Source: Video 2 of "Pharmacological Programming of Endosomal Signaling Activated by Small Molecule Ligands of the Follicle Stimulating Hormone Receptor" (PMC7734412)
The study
The authors compare the natural hormone FSH with synthetic FSHR ligands in HEK 293 cells expressing human FSHR, and examine receptor trafficking and cAMP signalling.

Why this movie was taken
It belongs to a set comparing receptor traffic at the plasma membrane under vehicle or different ligands; this one is probably 10 nM FSH, about 5 min after addition. FSHR carries an extracellular (N-terminal) SEP tag, a pH-sensitive GFP that is dim in acidic compartments and bright at neutral pH, such as outside the cell. Single panel, greyscale, live TIR-FM, which shows only the part of the cell close to the coverslip. Filmed at 37°C for 1 min at 10 frames per second; the printed clock runs from 00:00:00 to 00:00:59. No scale bar is visible in the frames supplied.

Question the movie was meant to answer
Can individual receptor insertion events be seen at the cell surface under this treatment, and if so how many, where, and how bright?

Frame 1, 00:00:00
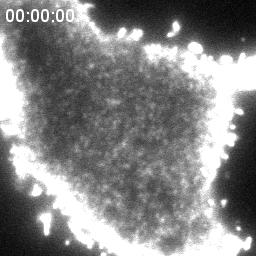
The cell is an HEK 293 cell holding human FSHR in its plasma membrane, with the SEP tag facing outward, where neutral pH keeps it bright. FSHR is a Gs-coupled receptor: hormone binding raises cAMP and drives the receptor into endosomes. Work on gonadotrophin receptors shows that many then return from small, very early endosomes. When a recycling vesicle fuses, its acidic lumen opens to the medium and SEP brightens abruptly, so an insertion should appear as a sudden spot that fades as receptors diffuse away. If this is the FSH condition, the movie asks how often that happens about five minutes after hormone.

At the start, the cell already carries much surface receptor. The adherent membrane has a dim, finely mottled signal, perhaps from uneven receptor density, small clusters or slight variation in distance from the glass. The margins and a process at one corner are saturated, probably because membrane folds or overlaps there, or lies closer to the glass; small receptor-bearing protrusions or membrane fragments fringe them. Insertions there would be hard to detect, so the basal membrane is the useful area. No spot in it can yet be called an insertion, because one frame cannot separate a new fusion from a standing cluster.

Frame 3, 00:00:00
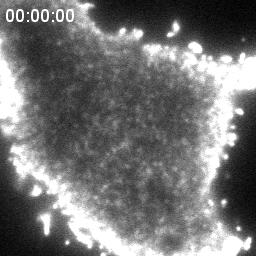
Surface FSHR has probably not left the membrane in this interval, although its SEP signal falls almost everywhere at once. With the clock still at zero, less than a second has passed, whereas clathrin-mediated uptake usually takes tens of seconds and would remove receptor patch by patch. The likeliest cause is bleaching, or rapid entry of SEP into a dark state, as illumination begins, so the dimming should not be read as hormone-driven internalisation.

As the saturated margins dim, they begin to resolve into uneven folds and small bright bodies, which supports receptor-rich, folded edge membrane. The cell outline and the outlying fragments hold their positions, so retraction does not explain the narrower bright rim.

In the basal membrane, a faint oblique streak near the centre persists, perhaps a ridge or a row of receptor clusters. The other mottling flickers without a distinct spot that brightens and spreads, so no insertion can be counted yet.

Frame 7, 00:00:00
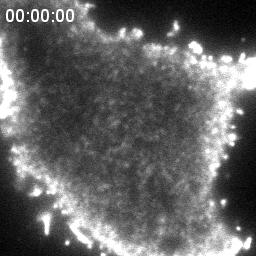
The cell keeps its receptor-bearing surface in place while SEP continues to dim, over only about four tenths of a second. The loss is stepwise from frame to frame and shared by margins, basal membrane and some detached fragments, which again fits bleaching or a dark state better than endocytosis. Because the footprint and edge protrusions do not move, the edge is not retracting.

With less saturation, the margin resolves further into small bright bodies and a loop, probably folds and short protrusions in which more membrane, and so more receptor, lies within the thin illuminated layer. These were already present, so they are not newly delivered receptor.

In the basal membrane, the central oblique streak is now broken and fainter, so the idea of a stable ridge is weaker; it may be a chance alignment of patches. A small patch toward the lower margin stays near its earlier position without a sharp brightening and spread. No insertion can be counted yet, and so short an interval says little about its rate.

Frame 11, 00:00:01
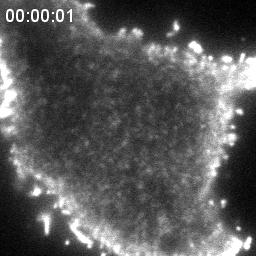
The cell keeps its surface receptor in place while SEP goes on losing signal, now more slowly than at the start. Over about 0.4 s the broad marginal band dims most visibly, leaving compact folds and protrusions standing out at unchanged positions. The detached fragments look less affected, but many are still saturated, so their loss could be hidden; this is not evidence that receptor is leaving the margin selectively. Bleaching or a dark state remains the likeliest cause.

In the basal membrane, receptor patches flicker on a scale of one to a few frames. One faint patch left of centre recurs at nearly the same place, but without an abrupt rise or outward spread, so it is more likely a small standing cluster or noise than a fused vesicle. A round dim area near the lower margin persists, perhaps where the membrane arches away from the glass. No insertion can be counted in this first second, which is too short to estimate a rate.

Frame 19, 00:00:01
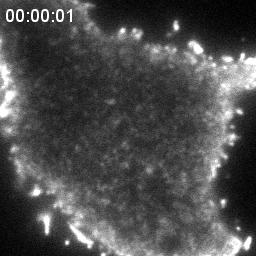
FSHR-SEP gathers in a small, slightly elongated spot in the basal membrane, above and left of centre, but this is more likely a standing receptor patch than a vesicle fusing. A patch at the same place is already visible in the first frame, weakens within the first second and regains contrast by 1.8 s. A vesicle opening to neutral medium should instead light up from nothing within a frame or two and then spread, and this site does neither. A cluster changing its receptor content, or membrane moving slightly closer to the glass, would explain it better.

A second, rounder spot below and right of centre was already faintly present and recurs at the same place; it is more likely a standing cluster, made clearer as the background falls.

The margins and corner process continue to dim without retracting, consistent with continued bleaching rather than receptor uptake.

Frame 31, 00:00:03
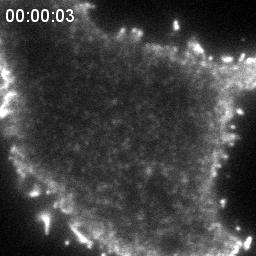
The basal membrane still shows no clear receptor delivery. The patch above and left of centre becomes a compact, rounder spot at about 2.0-2.7 s, then loses most of its contrast by 3 s. Receptor released by a fusion should brighten the membrane just around the spot as the spot fades, but that surrounding membrane only continues its slow dimming. A receptor cluster loosening, or its membrane shifting a little in the illuminated layer, is therefore more likely than a fusion. Bursts of the usual SEP kind should be visible even against this bright background, so their absence here probably means that none of ordinary size occurred.

The rounder spot below and right of centre persists at the same place with little change, supporting a standing cluster, possibly receptors held in a clathrin-coated structure.

Along the right margin, receptor-rich patches change shape while the outer protrusions stay fixed, probably small membrane undulations. The general dimming continues more slowly, with no sign of retraction.

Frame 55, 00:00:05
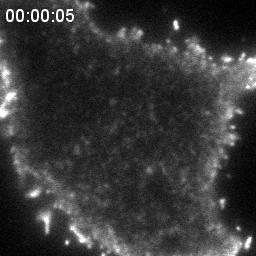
The cell makes its first clear receptor insertion. Inside the lower left margin, FSHR-SEP appears as a small spot within about a frame at 3.8 s, stays compact for roughly half a second, then widens into a diffuse patch and is gone by about 4.7 s. A vesicle opening its acidic lumen to the medium, then releasing receptor into the surrounding membrane, explains this sequence better than a cluster condensing or membrane nearing the glass.

The patch above and left of centre and the cluster below and right of centre persist without such a sequence, as standing receptor assemblies would.

The edge is remodelling while the footprint holds. At the upper margin near the corner process, a compact receptor-rich body loosens over about 2 s into a broader, mottled lobe, and the base of the process dims. This is probably actin-driven ruffling that changes how much membrane lies near the glass. A spot near the base of the process appears and disappears within about 1 s, but the margin fluctuates too much there to call it fusion.

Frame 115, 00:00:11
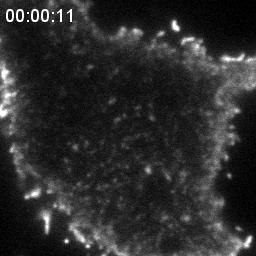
The cell delivers receptor to the basal membrane twice in clear bursts. In the upper left of the footprint, FSHR-SEP lights up at 7.4 s, holds as a point for about 0.5 s, then spreads into a diffuse patch and fades within another 0.6 s. Inside the left margin, a second spot appears at 10.0 s, brightens sharply at 10.2 s and spreads over the next 0.3 s. Onset within a frame or two followed by dispersal fits a vesicle fusing and releasing receptor.

Many smaller receptor clusters also stand out now. Most are unlikely to be insertions, because spots and edges blur together at about 6.2-6.8 s and sharpen together by 7 s, which points to a focus change; falling background also helps. Some may be clathrin-coated structures, but no coat marker tests this. The cluster below and right of centre is brightest at 7-8 s, then weakens but stays compact, so it still fits a standing cluster.

At the edge, a thin protrusion tip probably touches the glass beyond the upper margin from about 6 s until it disappears near 9.7 s. The lobe beside the corner process gains a narrow receptor-rich rim, and a curved fold appears at the base of the process, probably by ruffling.

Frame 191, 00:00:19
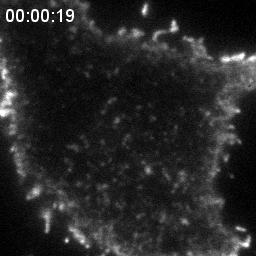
The cell inserts receptor near the lower margin of its footprint at 17.6 s. FSHR-SEP there rises from background to a bright spot within one frame, briefly brighter than the long-lived cluster, stays compact for about 0.3 s, then spreads outward and is lost by about 18.2 s, as receptors released by a fused vesicle would.

The cell's edge keeps remodelling at the upper margin. A short, receptor-bearing protrusion lengthens and bends outward until it meets a bright body that had looked detached, so that body is probably the tip or contact point of a thin process. Another bright body appears beyond the margin, clear by 15 s and elongated by 19 s. It lies off the footprint, so it is more likely a protrusion tip reaching the glass than an insertion. The receptor-rich lobe beside the corner process loses its rim, and the curved fold breaks into patches, so neither was stable.

The cluster below and right of centre persists throughout. A spot inside the right margin strengthens over about 2 s to 14-15 s, then fades partly and remains in place. This slow rise and lack of dispersal fit a growing receptor cluster, perhaps in a coated structure, better than a fusion.

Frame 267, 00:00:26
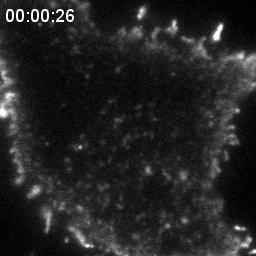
Receptor insertion into the basal membrane is now more frequent. In the dim upper left membrane, FSHR-SEP bursts at 19.1 s and again at a separate site at 23.2 s; each stays a point for 0.2-0.5 s, then spreads into a wider, fainter patch and vanishes within about half a second. Inside the lower left margin, a brighter one lights up in a single frame at 25.7 s, holds for about 0.7 s, then spreads. In each, signal summed over the site rises as the spot widens, so pore opening may come first and full release later. A weaker flash right of centre at 24.4 s is less certain.

A further spot left of centre rises within about two frames at 26.3 s, inside a diffuse patch, and outshines the long-lived cluster. This suits a fusion, but no spread is seen yet.

The cell also probably brings another thin protrusion onto the glass near the corner process: faint at 24 s, distinct at 25 s, a bright rod by 26 s. Its brightness suggests receptor that escaped bleaching outside the illuminated layer. The bent protrusion loses its middle by about 25 s while base and tip stay put, probably because the shaft lifts.

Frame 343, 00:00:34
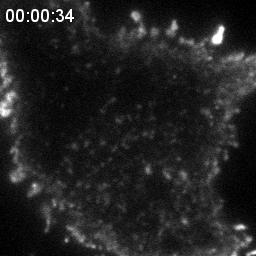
Receptor at the site left of centre leaves gradually: after its abrupt start, FSHR-SEP there falls by more than a third within 1 s, flares again near 28 s and returns to the level of its faint patch only by about 30 s. No halo spreads from it, so receptor may leak away slowly after fusion, or a vesicle may stay at the membrane and reopen, as shown for persistent fusions in neurons (PMC4217495); a flickering cluster remains possible.

Below the corner process, a spot that had begun to brighten peaks at 27.1 s, loses half its signal by about 29 s and then stays in place. It took nearly 1 s to rise and does not spread, so it looks more like a cluster or vesicle settling near the glass than a burst. Above centre, an existing patch brightens at 31-32 s, then fades. No burst as clear as the earlier ones occurs here, so delivery is irregular.

Beyond the upper margin, the bright rod's base swells, probably as more protrusion membrane settles. The bent protrusion's shaft stays missing, leaving separate stump and tip, so it has lifted for longer or broken. The body farther out becomes rounder and joins the margin by a stalk. Finger-like projections on the right margin soften, consistent with ruffling.

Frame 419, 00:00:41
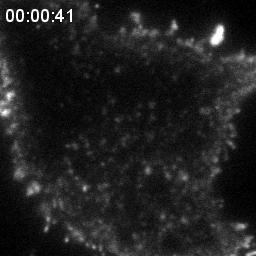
The cell inserts receptor at two sites on its right side. Inside the right margin, FSHR-SEP lights up in one frame at 35.1 s, stays compact for about 1 s, then spreads and disperses by 36.7 s. At the lower right, another spot appears at 37.7 s, doubles within a frame, briefly outshines the long-lived cluster and spreads away in about half a second. Both behave as fusing vesicles should, and their different holding times suggest that receptor release can lag behind pore opening. Close to the lower left margin, an existing patch flares from 41.0 s for about 0.6 s; its surroundings brighten only slightly, so this is a probable insertion.

Farther inside the lower left margin, a compact spot builds over about 3 s from 38 s and then stays. That gradual growth fits receptors gathering in a cluster, perhaps a coated structure, better than fusion.

The small spot below the corner process holds nearly steady, then fades by 41 s; internalisation, bleaching or dispersal could all do this. The long-lived cluster persists. Beyond the upper margin, the bright rod thickens, probably as more protrusion membrane settles, while the remaining tip of the bent protrusion shrinks and loosens.

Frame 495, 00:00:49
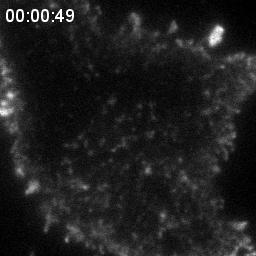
The cell makes its clearest receptor insertion so far. Close to the lower left margin, FSHR-SEP lights up in a single frame at 45.7 s, brighter than the long-lived cluster, and stays a compact point for about 1.5 s. At 47.2-47.6 s it swells into an expanding patch, its centre empties first, and the signal melts into the membrane by about 48 s. The summed signal more than doubles during the swelling. A vesicle that first opens a pore and later releases its receptors, or collapses fully into the membrane, would do this; a cluster or membrane moving nearer the glass would not produce the outward spread.

Dimmer bursts occur right of centre at 42.0 s, lasting about 0.3 s, and above centre at about 44.3 s, held for 1 s before spreading. Both are probable insertions.

The lower left cluster formed earlier stays compact to about 44 s, then softens into a faint patch. Inside the corner process, small spots come and go as the sheet turns from smooth to mottled, probably by ruffling, so none is secure. Beyond the upper margin, the bright rod begins to dim without moving away, consistent with bleaching. The long-lived cluster persists.

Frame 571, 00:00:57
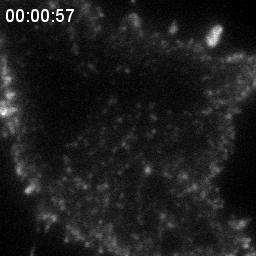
The cell inserts receptor below the centre of its footprint at 49.9 s. FSHR-SEP rises from background to nearly the brightness of the long-lived cluster in one frame, spreads within about 0.3 s and is gone by 50.4 s, as receptors released by a fused vesicle would disperse. A much dimmer flash left of and above centre lasts only 0.2-0.3 s at 51.2 s. In the dark membrane above centre, a dim spot appears at 56.4 s, holds for about 0.6 s and starts to fade at 57 s. Both are probable small insertions, but too faint to be sure.

The corner process keeps ruffling. Receptor-bearing membrane spreads broadly across its outer part by about 51 s; by 57 s its interior is darker and more signal lies along its edges. Because the margin stays put, the membrane is probably shifting height above the glass rather than receiving receptor. A spot at the notch below the process strengthens at 51-53 s, then weakens, but it was already faintly present on the moving edge and is more likely a fold. At the lower left margin, a finger-like projection loosens into a mottled patch from about 54 s. The long-lived cluster persists.

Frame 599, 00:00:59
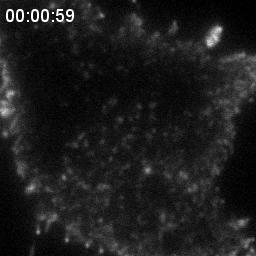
The minute ends without another clear insertion. Inside the lower left margin, a faint FSHR-SEP patch strengthens over about 2 s into a compact spot that is sharp at 58-59 s and still there at the end. Fusion bursts in this cell light up within a frame or two, so this slow growth fits receptors gathering in a cluster better. The dim spot above centre fades away in the first few tenths of a second, as the end of a small insertion or a simple flicker would.

Along the lower left edge, several short projections gain small bright tips, probably where filopodia or retraction fibres touch the glass. The left margin softens while holding position, and the corner process fills in again with diffuse signal, supporting ruffling that shifts membrane height.

The long-lived cluster has outlasted the general bleaching, as a standing receptor assembly would. Over the minute, the cell has made about eleven clear insertions across the basal membrane, each with abrupt onset, spread and loss, and a few dimmer probable ones. One cell cannot show whether hormone set this rate.

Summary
FSHR sits in the HEK 293 cell's plasma membrane with its SEP tag facing the medium. Surface receptor is abundant from the start; its signal drops steeply between 0 and 1 s and more slowly thereafter, most likely through bleaching or a SEP dark state, because the loss is widespread and too fast for endocytosis. From 3.8 s the basal membrane shows bursts of receptor insertion: FSHR-SEP lights up within a frame or two, stays a point for 0.1-1.5 s, then spreads into the surrounding membrane and is lost. As the background falls, and after a focus change at 6.2-6.9 s, many small standing clusters also become clear. Several hold their places to 59 s, most obviously one below and right of centre. The margins ruffle while the footprint largely holds. A probable protrusion reaches the glass beyond the upper margin at 24-26 s, thickens by 41 s, then dims.

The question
Yes. About eleven insertions are clear, starting at 3.8, 7.4, 10.0, 17.6, 19.1, 23.2, 25.7, 35.1, 37.7, 45.7 and 49.9 s. About five dimmer or less complete ones are probable. They are scattered over the basal membrane, including its dim upper left part, with three close to the lower left margin; events at the ruffling edge could not be separated. Most last 0.4-1 s and the longest nearly 2 s, similar to the 1.46 s average reported for the related LH receptor (PMC5732320). Their peaks range from about half to 1.7 times the brightness of the long-lived cluster, and five outshine it. Judged by the same strict test, the companion movie that is probably vehicle shows one such burst, this one 14 and the next in the series 48. The direction fits ligand-driven recycling, but each movie is one cell, cells differ in brightness and footprint, and treatments are inferred, so this does not prove an FSH effect.

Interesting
1. Receptors often wait in a compact lit spot before spreading, for up to 1.5 s at 45.7 s, and the summed signal then rises, commonly about twofold. A narrow pore that opens first, followed by wider opening or collapse, would explain this, as could a lit vesicle moving closer to the glass before release. In neurons some receptors are held at fusion sites by vesicles that close and reopen (PMC4217495). I am moderately confident of a two-step process. Brief acid pulses during the waiting phase would show whether the pore is open.

2. Standing FSHR clusters persist in place, the brightest from the first seconds to 59 s. They could be coated structures, adhesion-linked patches or membrane folds. Other spots build over 2-3 s, unlike the bursts. Persistence is certain, identity is not. A clathrin marker and a general membrane dye would separate these.

3. The late-arriving protrusion outshines the faded margin. Its receptor probably escaped bleaching away from the glass, but real enrichment, or contact from a neighbouring cell, is possible. A membrane dye and an actin marker, with alternating widefield and TIR imaging, would show its origin and receptor density.

